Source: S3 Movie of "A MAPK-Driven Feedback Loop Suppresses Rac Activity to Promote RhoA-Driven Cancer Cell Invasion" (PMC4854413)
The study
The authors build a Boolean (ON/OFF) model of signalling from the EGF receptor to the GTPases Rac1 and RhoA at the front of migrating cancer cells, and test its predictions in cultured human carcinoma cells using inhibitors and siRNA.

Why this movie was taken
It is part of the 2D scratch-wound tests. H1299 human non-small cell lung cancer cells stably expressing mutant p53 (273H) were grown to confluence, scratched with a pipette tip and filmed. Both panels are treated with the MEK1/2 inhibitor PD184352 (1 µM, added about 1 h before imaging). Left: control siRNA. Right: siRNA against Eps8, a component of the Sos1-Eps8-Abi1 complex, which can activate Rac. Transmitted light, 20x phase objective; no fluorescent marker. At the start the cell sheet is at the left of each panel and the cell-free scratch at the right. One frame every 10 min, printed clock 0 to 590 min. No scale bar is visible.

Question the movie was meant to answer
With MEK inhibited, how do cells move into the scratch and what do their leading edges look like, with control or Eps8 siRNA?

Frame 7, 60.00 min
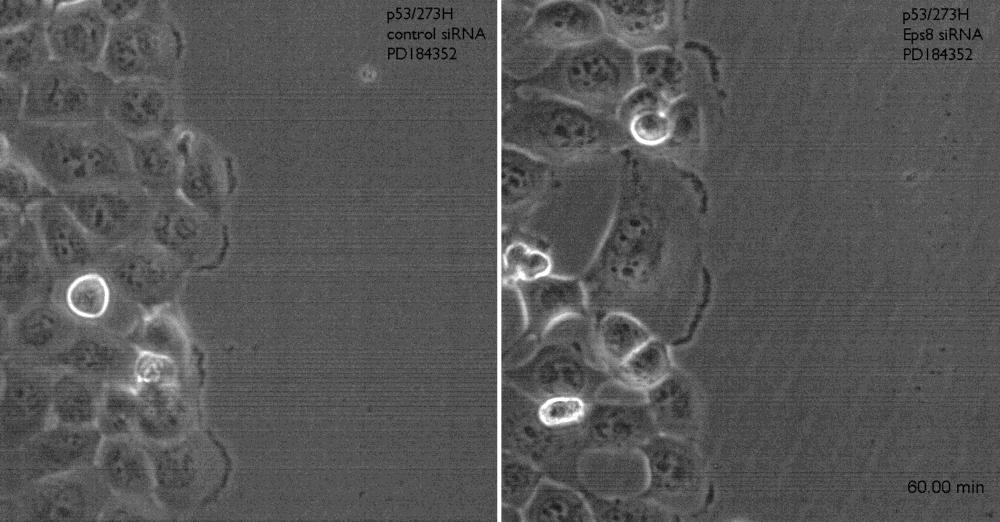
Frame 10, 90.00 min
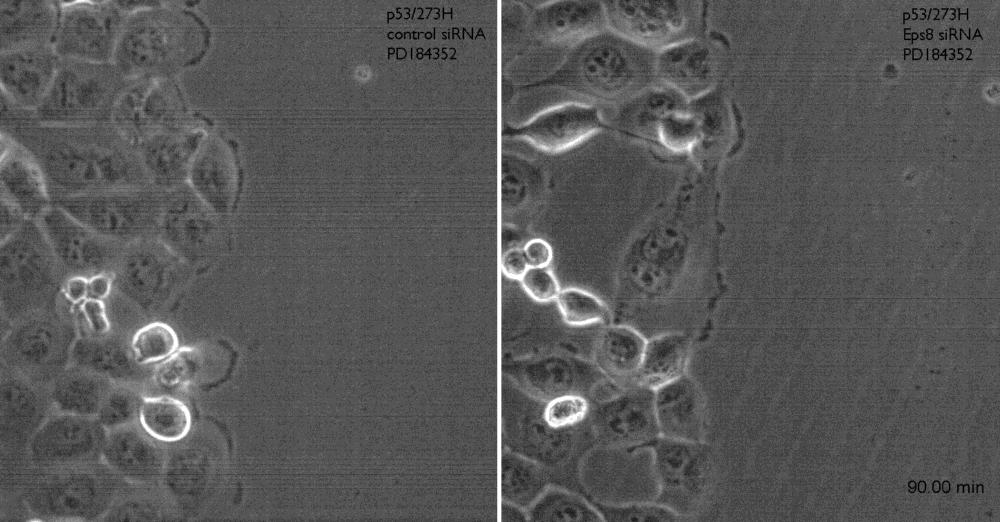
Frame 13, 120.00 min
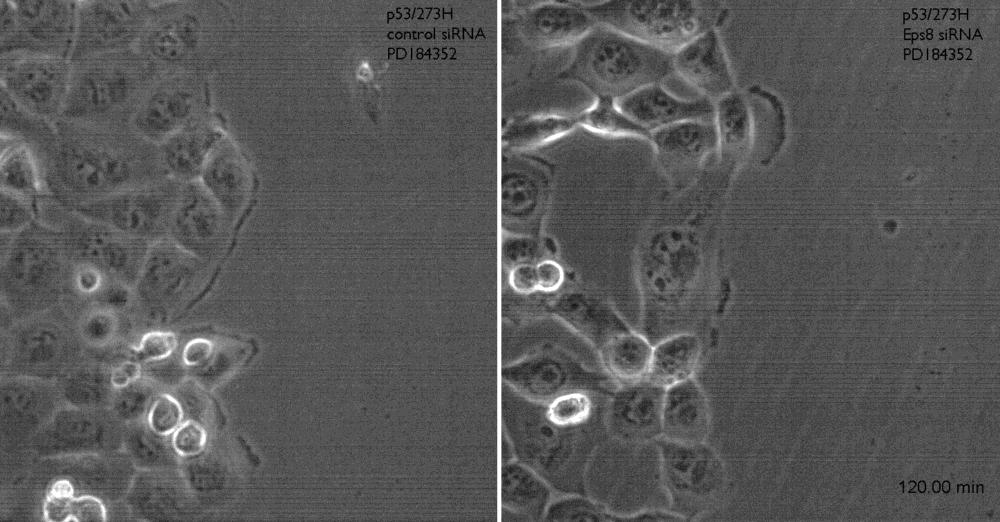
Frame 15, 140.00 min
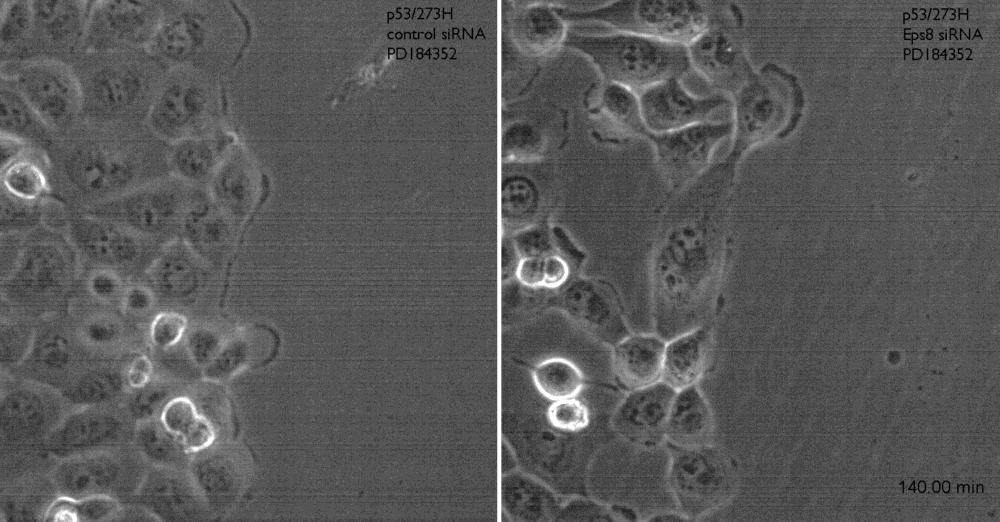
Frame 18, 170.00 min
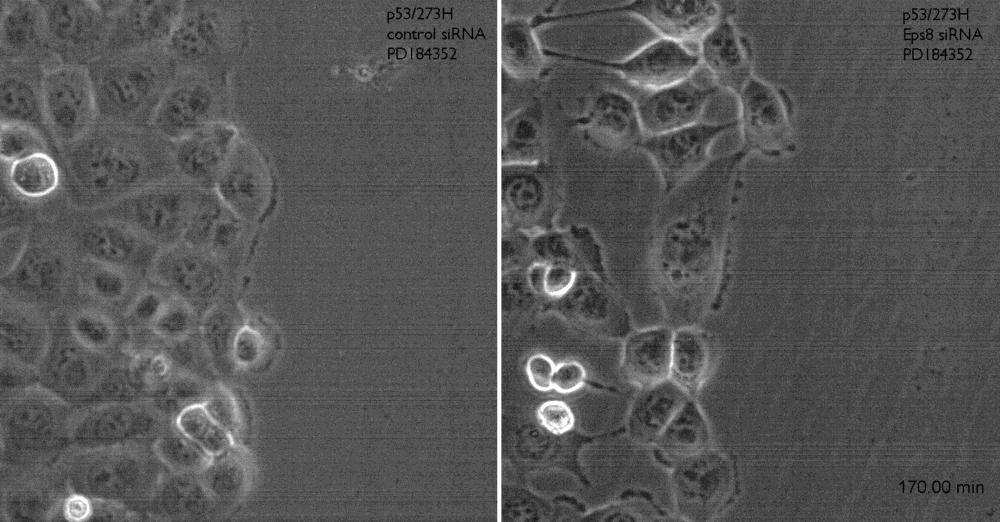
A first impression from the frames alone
The knockdown sheet tends to tear beside cells rounding for mitosis. Frames: the gap behind the giant cell opens by 50-60 min as its small neighbour draws in, and that neighbour is two bodies by 90. One paired cell contracts at 180 and is two-lobed at 210; the giant cell's lower tip lets go next to it at 200-220. The bridge just below narrows at 230 and is gone by 250. Control cells also divide near the edge (320-500 min), but the front is only notched. Established: rounding cells lose much of their substrate adhesion and stiffen, so they can be weak points under tension. Inference: Eps8 loss may matter most when junctions must hold around a dividing neighbour, so cohesion would fail through ordinary mitosis. The notes treat divisions and ruptures mostly as separate events.

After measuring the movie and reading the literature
Sheet tears near dividing cells; cause not shown
In one field of cancer cells lacking Eps8 and treated with a MEK blocker, three of four scored tears opened near a dividing or rounding cell, but divisions are very common there and three of four separations in cells with normal Eps8 and no MEK blocker had no dividing partner.

What is missing comes first: no test here can show cause. That needs many fields per arm, a blind count of separations and blocked mitotic entry. There is one Eps8 siRNA field and no junction marker.

The tears are real. Three of four complete separations that I scored in the Eps8 panel lie near a dividing or rounding cell; the fourth is 103-113 px from the nearest detected body. In detail the timing is weaker than the first reader says. The giant cell withdraws its own rear at 40-60 min while the small neighbour is still flat at 50 min; that neighbour is two bodies at 90 min. The giant's tip finally leaves the partner that is not dividing. The bridge is drawn into a thread by a cell crawling away, although another partner rounds at about that time.

Two tests disagree. Opened interior area is no more often near rounded bodies than in time-shifted data (50 px: 0.57 against 0.52, p=0.42), and 53% of all cell area lies within 50 px of such a body over -30 to +50 min. This test under-calls gaps beside bright halos. Against my reading, the three named sites are closer to rounded bodies than random points on cell edges, nominal P=0.033-0.048, driven by the tip release and bridge; the first gap is ordinary. Those sites were chosen for being near mitoses, so that P is too favourable.

Cells with normal Eps8 also come apart. In the mutant-p53 DMSO panel of S1, three of four scored separations had no dividing partner; in the fourth the cell rounded soon after. Control siRNA cells divide at or just behind the front and leave pockets or notches, and the mutant-p53 AZD6244 panel stays cohesive despite divisions.

The source paper reports fast random movement that MEK inhibition slows and Eps8 knockdown preserves, and its stills show separated cells. It does not score cohesion or mitosis in what I read. Mitotic de-adhesion and its dependence on Ras-ERK and Cdc42 are known.

I put mainly coincidence in a scattering, division-rich field at about 60%, a local and general contribution of rounding at about 34%, and an Eps8-specific effect at about 5%. The last is the only part that would be new, and it is untested.

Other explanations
(a) Mitotic rounding helps locally by shrinking a footprint and loosening contacts in any thin sheet, not Eps8-specific (about 34%). FOR: site test nominal P=0.033-0.048; retraction and gap growth coincide at frames 7-10; one of four S1 separations precedes rounding. AGAINST: area test p=0.32-0.58; front divisions in control and in the Eps8 panel at frame 33 cause no tear.
(b) Eps8 loss specifically weakens contacts around dividing neighbours, the first reader's inference (about 5%). FOR: 3 of 4 events, and a more intact control front. AGAINST: one field per arm, no junction marker, 3 of 4 S1 separations without division in Eps8-replete cells.
(c) Field difference: the Eps8 field starts looser, with a giant cell over the weak spot; control is crowded. Compatible with (a) and the best explanation; not separable here.
(d) Imaging artefact (<1%): small drift, unique frames, gaps persist.

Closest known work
Nearest opened: PMC7614879 (keyword passages). Rounding needs partial de-adhesion; cells stay tethered by retraction fibres; Ras-ERK severs these through contractility, reversed by MEK inhibition. Differs: MCF10A, Ras, no Eps8, no sheet rupture in passages read.
PMC5505699 (keyword passages): Cdc42 loss enhances mitotic de-adhesion and rounding via RhoA; outcome is entosis, not gaps.
PMC4854413 (source, opened): same movie; migration only.
PMC11525174 (keyword passages): monolayer rupture; few divisions in its assay, no rupture at mitosis in passages returned.
Not opened, abstract or opening only: PMC7132200 (E-cadherin lowered during mitotic rounding in Drosophila), PMC5361196 (similar cadherin tension in dividing and non-dividing Xenopus cells), PMC10165398 (interphase rounding after partial adhesion loss).
Left as new: only the untested idea that Eps8 loss makes contacts fail around dividing cells; my searches found no paper on it (open papers, titles and abstracts).

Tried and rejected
Simple local-variance segmentation filled empty area because of row stripes; replaced by a stripe-corrected random forest, which still misses pale lamella and space near halos. The whole-panel opening test was dominated by front flicker and debris; interior openings used instead. Enclosed-hole totals jump when a rear bay is cut off (Eps8 frame 36) and reach about 4700 px in control (partly misclassified), so arms are not compared on them. A persistent bright body and a floating body were masked approximately; the detector may include dying cells. My first report called the match no better than chance from the area test alone; the site test is less clear-cut, so that wording and the 75% were lowered. S1 separations were scored by eye in selected frames, not blind.

